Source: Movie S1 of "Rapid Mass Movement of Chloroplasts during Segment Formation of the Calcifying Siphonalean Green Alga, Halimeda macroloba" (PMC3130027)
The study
The authors follow the development of new segments in the calcifying green seaweed Halimeda macroloba from the Great Barrier Reef. The plant is built of segments made of branching filaments with few cross-walls. A new, initially colourless proto-segment forms by day at the tip of an older parent segment. They use microscopy, chlorophyll fluorescence imaging, oxygen microelectrodes and inhibitors.

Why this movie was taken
It animates an imaging-PAM (pulse-amplitude-modulated chlorophyll fluorimeter) series of a proto-segment and its parent segment. The plant was field-collected, untreated and kept in the normal dark night, apart from weak modulated blue light and blue saturating pulses (<1 s) every 5-15 min. The matching figure shows colour photographs and false-colour maps of absorptivity (red-light absorption), fluorescence yield F (chlorophyll distribution) and quantum yield of photosystem II (photosynthetic activity); which of these appear in the movie, and the panel layout, is not stated. The caption gives about 6 h; the figure covers 17 h. No scale is given. Title cards open and close the file.

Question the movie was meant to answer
How do chlorophyll distribution and photosynthetic activity in a new segment change over time, if at all, and where?

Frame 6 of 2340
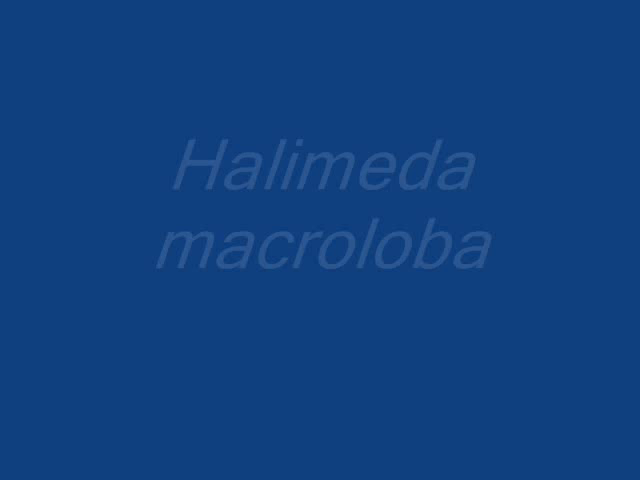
Halimeda macroloba builds its body from calcified green segments, each a mesh of branching siphons: tubular filaments with many nuclei and few cross-walls, so cytoplasm and organelles can in principle travel long distances without crossing a cell boundary. In Halimeda generally, siphons at a segment's surface swell into tightly packed utricles, where chloroplasts harvest light, and aragonite precipitates in the spaces between filaments. A new proto-segment grows from the tip of a parent segment by day and starts colourless, so it presumably depends on the parent for carbon at first.

The experiment asks whether, when and where this pale tissue gains chlorophyll and working photosystem II during a dark night. Fluorescence yield F mainly tracks chlorophyll, though it also varies with photochemistry and quenching; the quantum yield, from saturating pulses, reports how efficiently photosystem II uses absorbed light. New pigment could come from chloroplasts imported from the parent, or from plastids maturing or multiplying in place. An advancing front from the junction would favour import, while greening everywhere at once would favour local development.

The plant is not yet in view: this frame is a title card naming the species, so it gives no evidence of the starting state of either segment.

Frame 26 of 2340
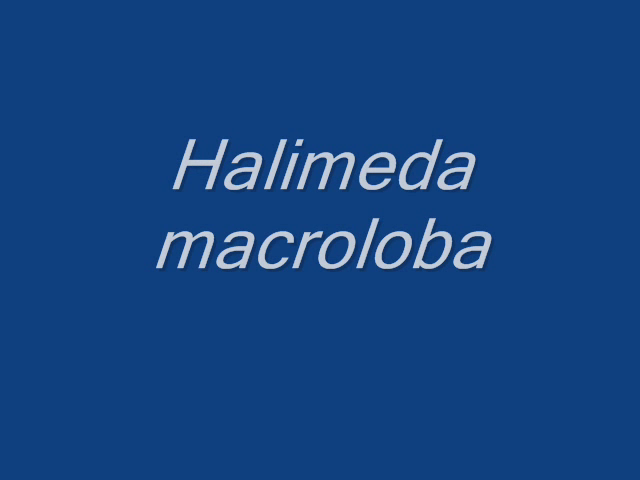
Neither segment of the alga has come into view yet: only the species title has faded in, so this interval says nothing about chlorophyll or photosystem II in the proto-segment or its parent, and elapsed movie time here is not biological time.

One point sharpens how the first maps should be read. A siphon has few cross-walls, so parent and proto-segment may share continuous cytoplasm, yet the young tissue starts colourless; if so, something other than a wall, probably the control of organelle movement along the cytoskeleton, would have to keep mature chloroplasts out. The plant is also in near-darkness, and many green algae can make chlorophyll without light, so greening at night would not by itself prove import. Where signal first appears, and whether the parent loses any as the new segment gains it, will be more telling.

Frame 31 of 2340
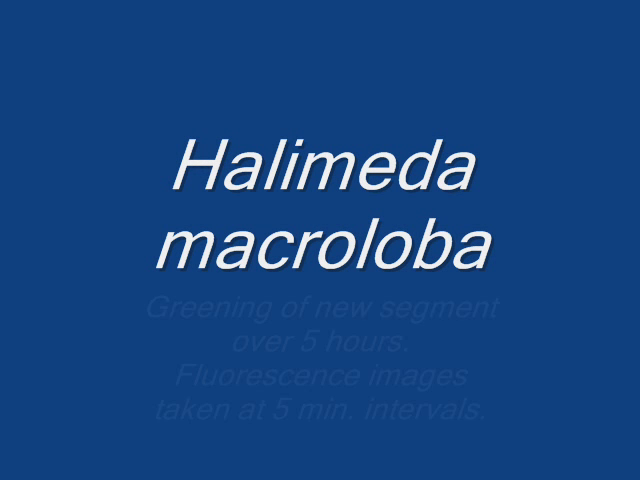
The plant is still not shown, but the card now gives the authors' own description: a new segment greens over 5 hours, followed by fluorescence images every 5 minutes. That is their claim and not yet something the movie shows, and it differs slightly from the caption's 6 h. It suggests about 60 time points, and that the maps may show fluorescence yield, the proxy for chlorophyll, rather than photosystem II quantum yield.

The timescale matters. Five hours is short for plastids to multiply many-fold by division, but long enough for pale plastids already in place to make some chlorophyll. It also suits transport: in other siphonous green algae, organelles move along cytoskeletal tracks at roughly a micrometre per second, which would be about 0.3 mm per image and nearly 2 cm in 5 h. A front of imported chloroplasts should therefore be resolvable as it advances from the parent.

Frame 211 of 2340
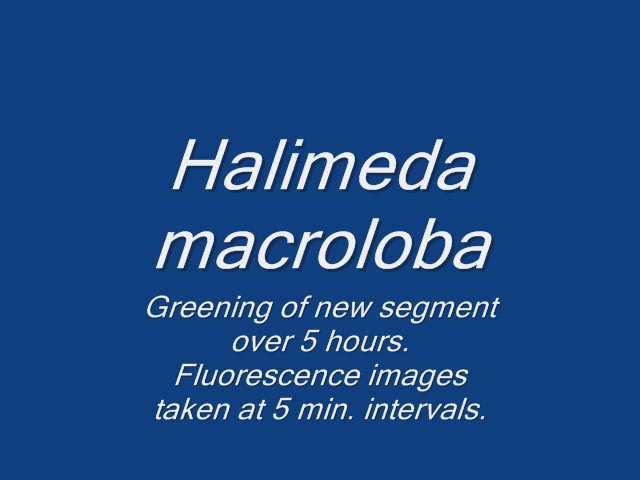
Neither segment of the alga has appeared yet: the authors' description has simply finished fading in and then holds, so this stretch shows nothing about chlorophyll or photosystem II.

One caution for the coming maps is that the alga is not in complete darkness, since the fluorimeter gives weak blue light and brief blue pulses. In siphonous relatives such as Bryopsis, blue light makes chloroplasts accumulate where it falls by slowing the microtubule-dependent streaming that carries them (PMC4853393), so the measurement itself could in principle alter how plastids are distributed. The light is weak and the pulses last under a second, so this is probably a minor influence, but the movie alone cannot exclude it. The parent segment gets the same light and can expose drift in the lamp or camera, but it cannot rule out blue light trapping moving chloroplasts in the new segment, because that too would raise signal there alone.

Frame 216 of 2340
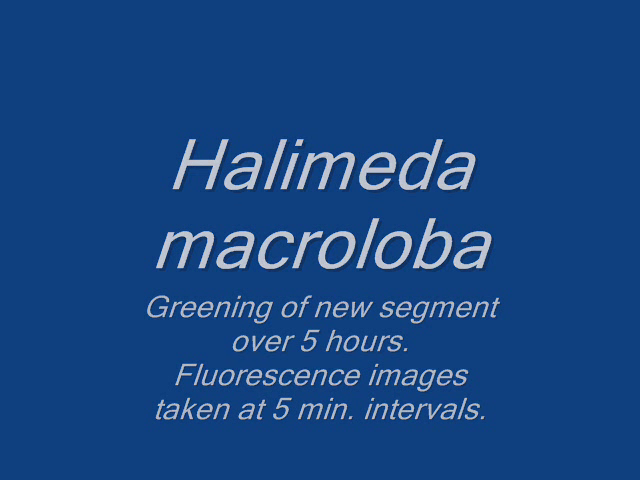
Neither segment of the alga is visible yet. The authors' description is only fading out, so this interval says nothing about chlorophyll or photosystem II in the proto-segment or its parent.

The first map will matter for its baseline. If the proto-segment starts almost without fluorescence beside a bright parent, it probably holds few pigmented chloroplasts. A weak signal throughout would instead suggest that some chlorophyll-bearing plastids are already in place and could mature there.

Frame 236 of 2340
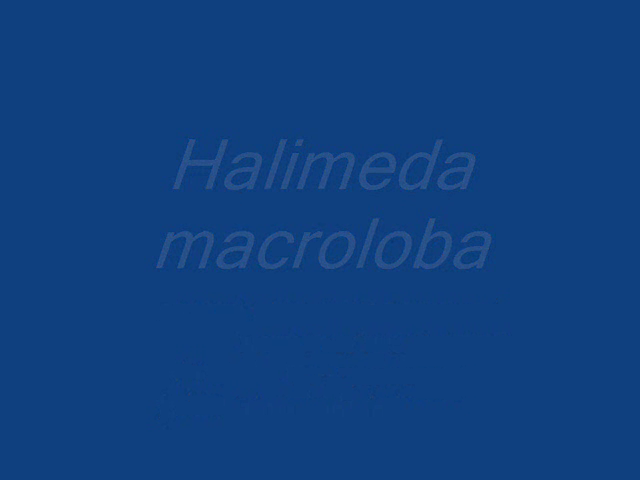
The alga is still out of view: the title text has almost faded away and no tissue has replaced it, so there is still no evidence about chlorophyll or photosystem II in either segment.

My first note drew the contrast between import and local development too sharply. A front advancing from the junction could also arise if older tissue near the parent matured its own plastids first. Conversely, chloroplasts carried inward along central siphons and then out through many side branches could brighten the surface almost everywhere at once. The pattern of F will therefore need support from its speed, from any matching loss in the parent and, outside this movie, from microscopy or the cytoskeletal inhibitors that a transport explanation would call for.

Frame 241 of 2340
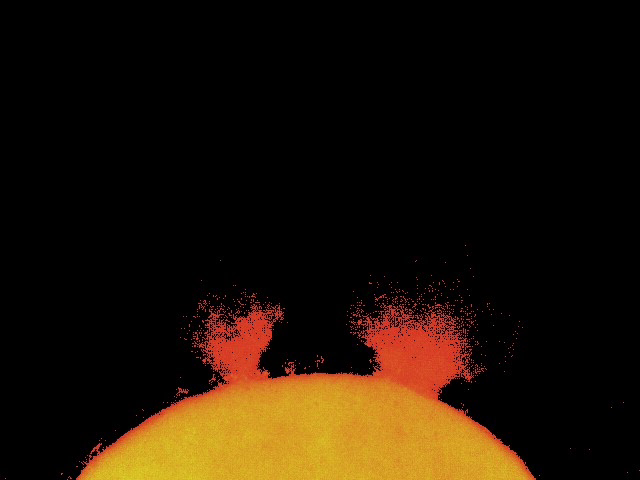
The parent segment carries dense chlorophyll, while two outgrowths on its upper margin, probably two young proto-segments rather than the single one I had assumed, hold little. This looks like a map of fluorescence yield F: the parent gives a strong, fairly even signal, and each outgrowth a weak one that is continuous at its base and breaks into scattered pixels toward the tip.

The series therefore opens with a base-to-tip gradient. Either chloroplasts have begun entering through the junctions, or the older basal tissue has greened first; one map cannot separate these. Some basal signal may also be parent fluorescence scattered through the pale tissue, though the dark gap between the outgrowths argues against simple glare. The blank region beyond may still contain colourless siphons, because F below the cut-off shows nothing, so the real tips are not yet known. The parent is slightly dimmer near its upper margin, but depletion would need to be seen developing over time.

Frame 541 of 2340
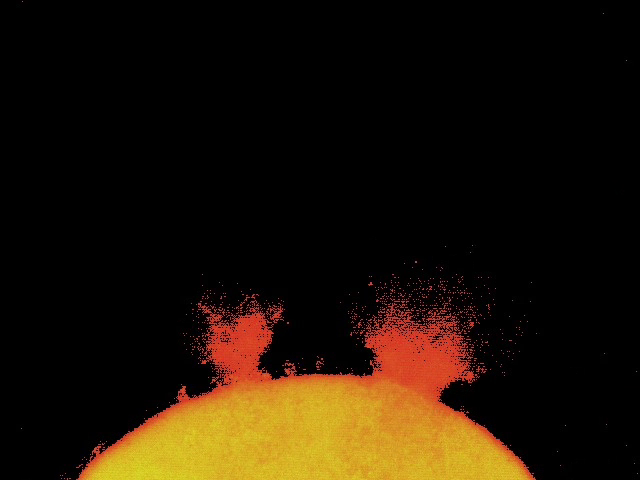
The two proto-segments remain almost as poor in chlorophyll as at the start. Weak F is still confined mainly to their bases, and its ragged outer limit has not moved toward the tips beyond pixel flicker near the detection cut-off. If plastids are to be delivered or matured here, this is a lag: the basal signal may come from a small standing population of plastids, with some light scattered from the parent.

The parent changes more. F rises steadily and becomes mottled through its interior, while the upper rim and especially the shoulder beneath the larger outgrowth grow dimmer, so the contrast inside the parent increases. Its chloroplasts may be regrouping, or quenching and photochemistry may be shifting differently across it. The shoulder was weaker from the start and one edge of the dim patch is unnaturally straight, so imaging shapes it partly. Even a true loss there would not demonstrate export, because the larger outgrowth gains nothing meanwhile.

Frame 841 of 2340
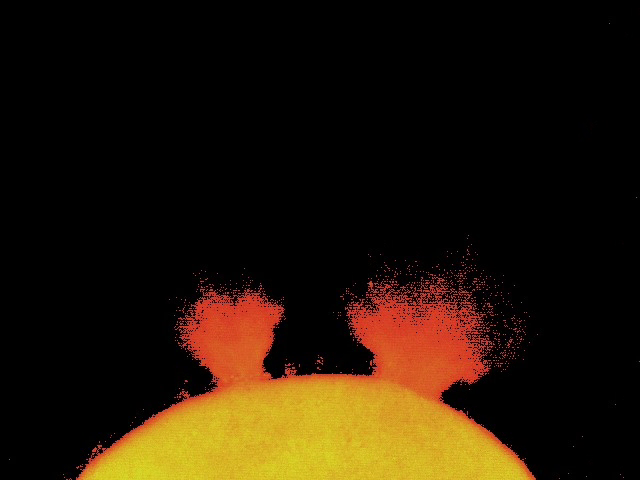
The lag has ended: both proto-segments are gaining chlorophyll signal, slowly at first and then clearly in the last third of this interval. The stalk of the smaller one brightens first and the larger one follows about 10 to 15 min later, at one map per 5 min. F rises most in stalks and central cores, and the half-filled front climbs to about half the final height of the smaller outgrowth and somewhat over a third of the larger one, while the farthest scattered pixels hardly advance. Existing tissue crossing the cut-off explains this better than growth.

Chloroplasts entering through the junction and spreading from central siphons would give this pattern, as would plastids greening along an age gradient. Similar onsets suggest a shared cue.

The parent is not steady. The shoulder beneath the larger outgrowth dims further, then recovers past its starting level just before or as that outgrowth begins to green, and the whole parent climbs before levelling off. Once the parent has levelled, the blades' continuing rise cannot be lamp drift. Its earlier rise could be chloroplasts moving outward or a change in quenching.

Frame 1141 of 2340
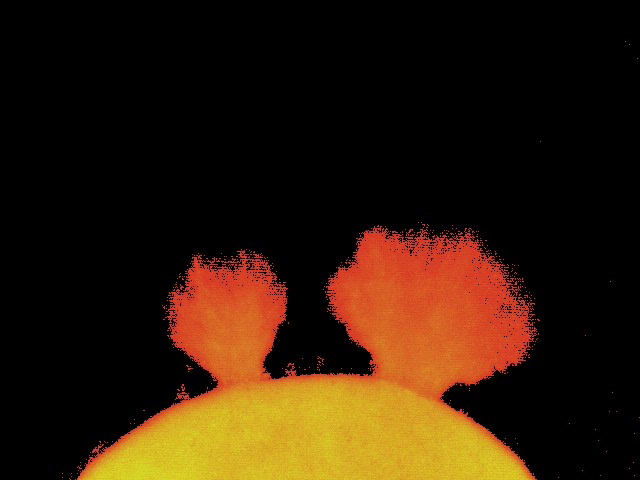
Chlorophyll signal is now spreading outward through both proto-segments. F keeps climbing in the stalks and cores while the denser signal pushes through the sparse zone into the flanks and distal lobes. In the larger outgrowth, the lobe nearer its neighbour fills before the opposite flank, and faint streaks fan out from the stalk toward the lobes. That layout suggests bundles of siphons, with chloroplasts probably moving outward along them and into side branches.

This base-to-tip progression makes import from the parent more plausible, although plastids maturing along an age gradient could still produce it. The half-filled front moves about twice as far in the larger outgrowth as in the smaller, so the two nearly keep pace as fractions of their size. A detection front is not the path of single chloroplasts, but organelles travelling at one fixed speed would not obviously do this.

The parent stays far brighter. Its centre, well below the junctions, gives back about half of its earlier gain, while its tissue nearest the outgrowths does not dim. That is compatible with plastids being drawn from deeper in the parent, or with altered quenching, and demonstrates neither.

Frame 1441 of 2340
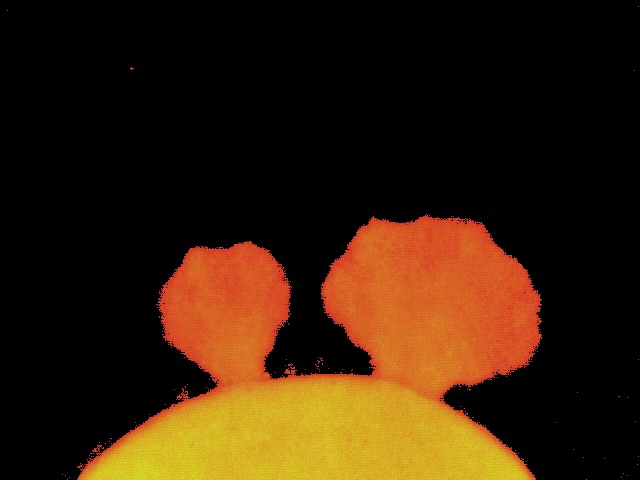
Chlorophyll-bearing plastids now probably occupy both proto-segments out to their margins. The sparse tips and outer flank of the larger outgrowth fill in first. The edges then sharpen into lobed outlines that barely move late in the interval, while F keeps rising inside them. This is what pigment reaching the end of existing colourless tissue would look like, and supports the earlier view that the spread was mostly not elongation, though slight growth cannot be excluded.

The base-to-tip gradient is flattening, because F in the stalks changes little while the distal lobes catch up. If chloroplasts are being imported, the stalks would be acting as conduits, passing plastids on to accumulate in the blades. Local maturation that finishes first in older basal tissue would give the same pattern. The distal centres and the larger outgrowth's outer flank remain weakest, so filling is incomplete.

The parent stays brighter, with no matching loss, so export remains unproven. F alone also cannot show whether the new pigment is photosynthetically competent.

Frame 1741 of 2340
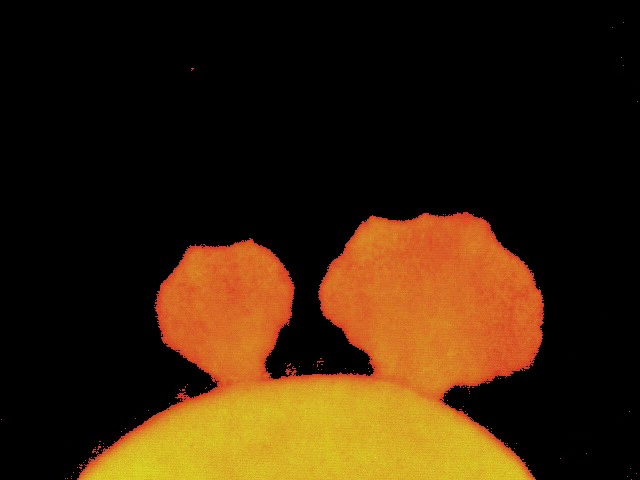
Both proto-segments are still gaining chlorophyll signal, but now by filling within their outlines rather than spread. F rises throughout the blades, most in the flanks and distal part of the smaller outgrowth, which had lagged behind its stalk, and less in the stalks and cores. In the larger one, the lobe and upper margin nearest its neighbour are among the brightest blade regions, while the distal centre and outer flank rise at a similar pace but remain behind, as does a small central patch in the smaller blade. Plastids are therefore probably accumulating across the whole tissue from unequal starting levels, though tissue thickness or calcification could also shape F.

The outlines creep outward only slightly, on the flanks as well as the tips. Thin marginal tissue crossing the cut-off explains this at least as well as growth.

The parent hardly changes overall: the shoulder beneath the larger outgrowth gains a little and the opposite side loses a little. Visible depletion does not accompany this greening, and a plant-wide change in quenching would be expected to raise the parent too.

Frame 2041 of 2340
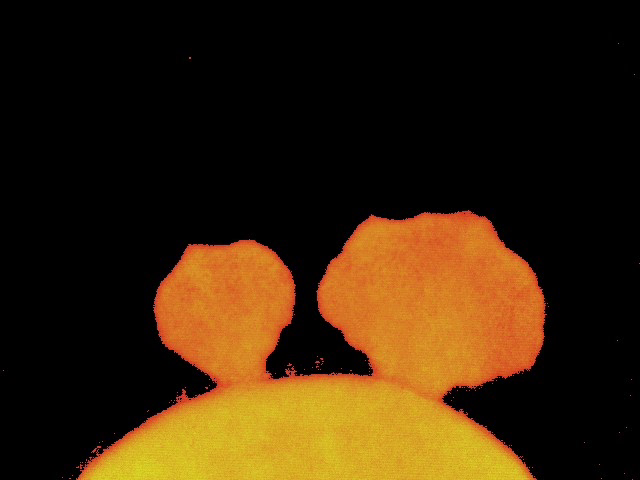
Both proto-segments are still accumulating chlorophyll signal, almost entirely within their established outlines and about as fast as in the preceding interval, so there is no sign of a plateau. The rise is now nearly uniform: the stalks, which had been almost static while the lobes caught up, brighten as much as the blades. In the smaller outgrowth the weak centre largely blends in; in the larger one the outer flank and distal centre improve but remain weakest. Plastids are probably still arriving or maturing everywhere, rather than only filling the last sparse regions.

A narrow band at the junction remains dimmer than both the parent and the stalk above it, clearly in the smaller outgrowth and only faintly in the larger. In Halimeda, segments are joined by uncalcified nodes through which medullary siphons pass (PMC10024899), so the band could be a conduit holding few plastids at any moment, though the parent's rim is dim elsewhere too. Low F there neither excludes nor proves import.

The parent dims slightly. The change is too small to show chloroplast export rather than altered quenching, and the blades still remain well below the parent's signal.

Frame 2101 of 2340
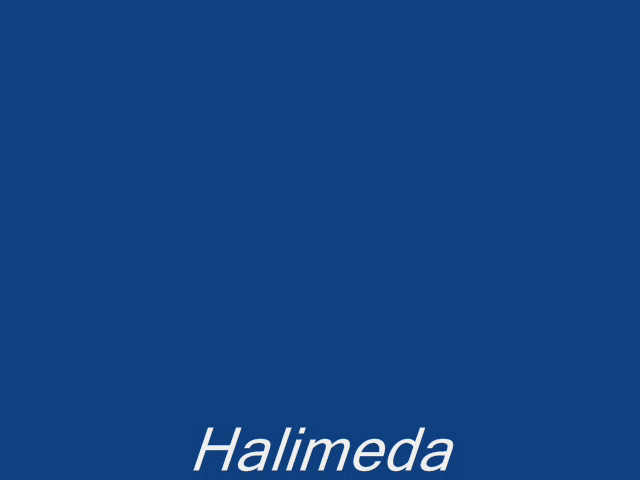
The alga has left the view and a closing title is appearing, so the last map is the movie's endpoint: both proto-segments hold chlorophyll out to their margins, but their F remains below the parent's. The sequence was a lag, rapid base-to-tip filling, then slower but steady brightening throughout both blades with no plateau. This fits chloroplasts streaming from the parent through shared siphons, but plastids maturing along an age gradient remain possible.

The parent's F is a poor guide to export. It rose during the lag and early greening, then levelled, with part of its centre dimming during the main filling and a slight decline at the end, so no simple loss mirrors the blades' gain. In dense green tissue, chlorophyll absorbs most of the exciting light and reabsorbs some fluorescence, so F can stay high even if many chloroplasts leave. The same effect could make late filling of the blades look slower than it was.

The movie shows a single fluorescence series, so whether the new pigment serves working photosystem II needs the quantum-yield maps, and its origin needs microscopy or inhibitors.

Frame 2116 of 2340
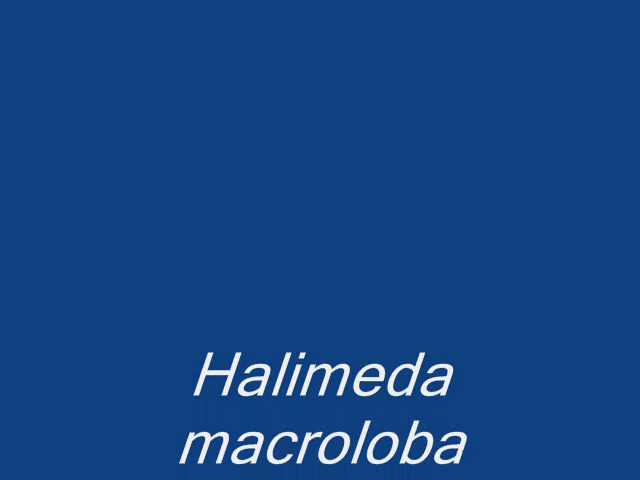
The alga stays out of view while the closing title naming the species scrolls in, so this interval adds nothing about chlorophyll in the parent or the proto-segments.

The completed series does allow a rough timing. About 61 maps were shown, each held equally long, which at the stated 5 min per map gives 5 h. The proto-segments then spent about 80 min in the lag, and the main base-to-tip filling took roughly two hours, during which the half-filled front crossed about two thirds of each segment's length. An organelle moving steadily at about a micrometre per second, the speed assumed earlier, would cover around 7 mm in that time, so cytoskeletal transport is fast enough in principle if the segments are of that order. Without a scale this cannot be turned into a measured speed. The front travelled farther in the larger segment in the same time, and plastids maturing in sequence along existing siphons could keep the same pace.

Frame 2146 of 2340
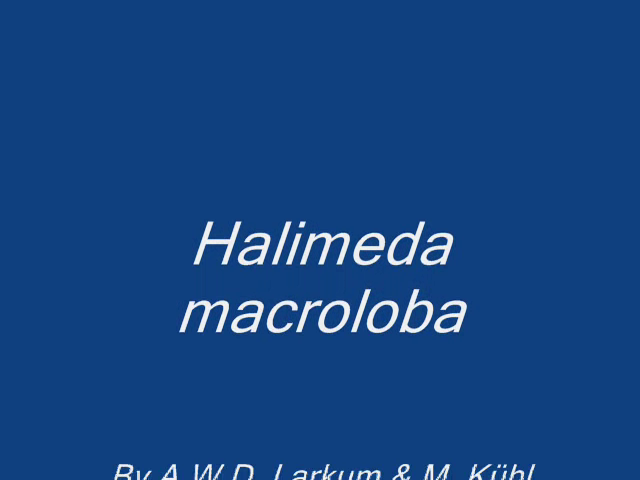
The alga remains out of view while the species name and the authors' credit scroll in, so this interval shows nothing new about chlorophyll or photosystem II in the parent or the proto-segments.

The timing of the greening may matter to the plant. In other work on Halimeda, new segments stay pale through much of the night and green up near dawn, which has been interpreted as keeping costly photosynthetic machinery away from day-active grazing fish while the tissue is soft and weakly calcified. The movie carries no clock, so it cannot place this filling relative to dawn; if it came late in the night, a new segment could begin fixing carbon soon after sunrise, provided its photosystem II is functional. Either imported or locally matured plastids could serve that end. Blocking the cytoskeleton should stall import, whereas blocking chlorophyll synthesis should mainly stall local greening; the movie tests neither.

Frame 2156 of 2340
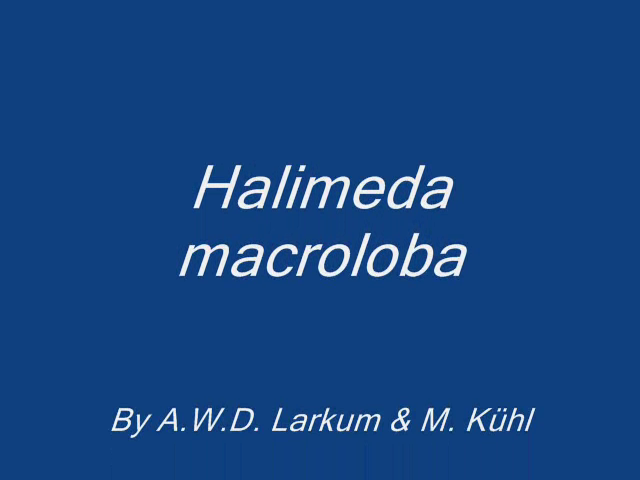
The alga is still out of view while the species name and authors' credit scroll upward, so this interval adds nothing about chlorophyll or photosystem II in the parent or the proto-segments.

The start of greening in both proto-segments within about 10 to 15 min of each other, after a lag of over an hour, fits a shared cue such as an internal clock, and the parent's own rise in F over the same stretch suggests the cue may reach the whole plant. A developmental stage reached by both at almost the same time would look similar. Telling these apart would need plants kept in extended darkness or on a shifted light cycle.

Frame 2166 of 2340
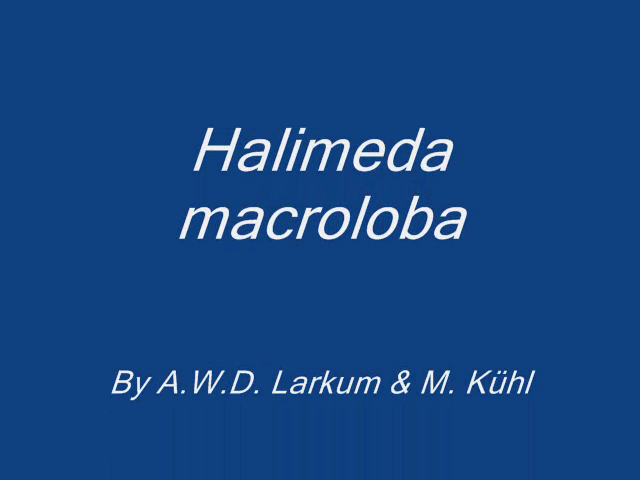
The alga remains out of view while the closing credits keep scrolling, so neither the parent nor the proto-segments show any further change in chlorophyll or photosystem II.

The darkness is known from the experimental background, and it was not complete. The fluorimeter's weak blue light and pulses could in principle have supported some light-dependent chlorophyll synthesis, because one late step, the reduction of protochlorophyllide, can be driven by blue light. Many green algae, including Bryopsis hypnoides from the same order as Halimeda, also carry chloroplast genes for a light-independent enzyme for that step (PMC4337275), so local greening remains possible with or without the instrument's light. Chloroplasts that arrived from the parent already pigmented would not need new synthesis at all. An unilluminated plant examined only at the end of the night would show whether the measuring light mattered.

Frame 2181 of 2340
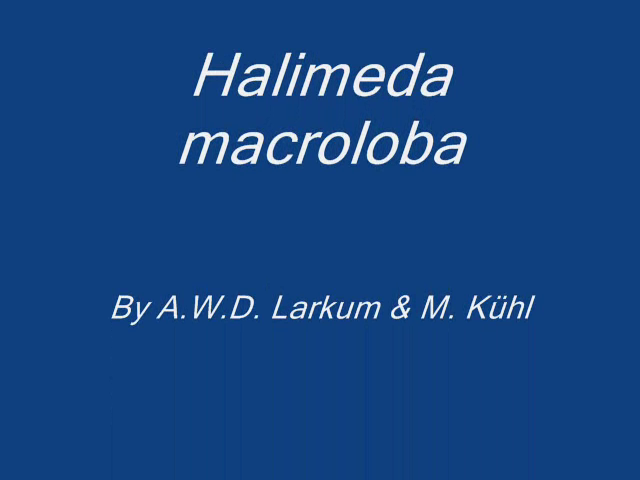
The alga stays out of view while the closing credits scroll on, so neither the parent nor the two proto-segments give new evidence about chlorophyll or photosystem II.

An earlier note treated a cytoskeletal block as a cleaner test of import than it is. Inside a proto-segment, plastids already present could also ride the cytoskeleton from the siphon cores to the surface, so stopping that movement might dim F even if nothing came from the parent. A more direct test would be to sever or block the junction before the lag ends: import should then fail, while local maturation should continue if the wounded siphons survive. Wounding could itself disturb greening, so following individual chloroplasts across the junction by microscopy would be the stronger evidence.

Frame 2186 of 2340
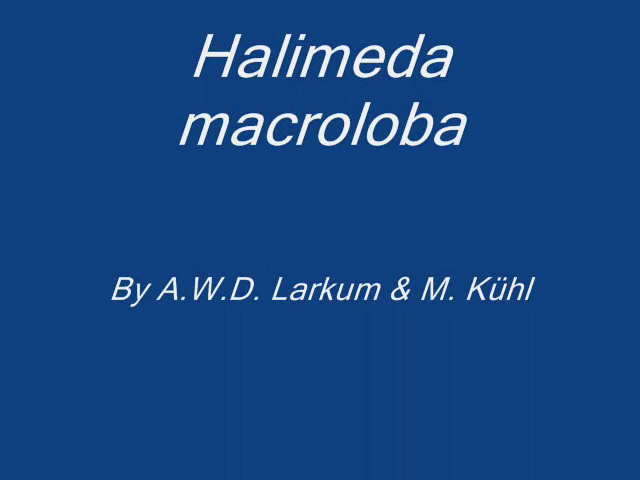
The alga is still out of view behind the scrolling credits, so this interval shows no change in chlorophyll or photosystem II in the parent or the two proto-segments.

Earlier notes treated the quantum-yield maps only as a check on photosynthetic competence, but they could also bear on the pigment's origin. Mature chloroplasts imported from the parent would probably show near-parental quantum yield as soon as their F became measurable. Plastids greening in place might start with a low yield that rises as photosystem II is assembled. The test would not be decisive, because imported chloroplasts could be temporarily stressed and local photosystem II could be assembled efficiently from the start. Early readings near the junction could also include scattered parent fluorescence, so the distal lobes, just as they cross the detection cut-off, would be the more informative place to look.

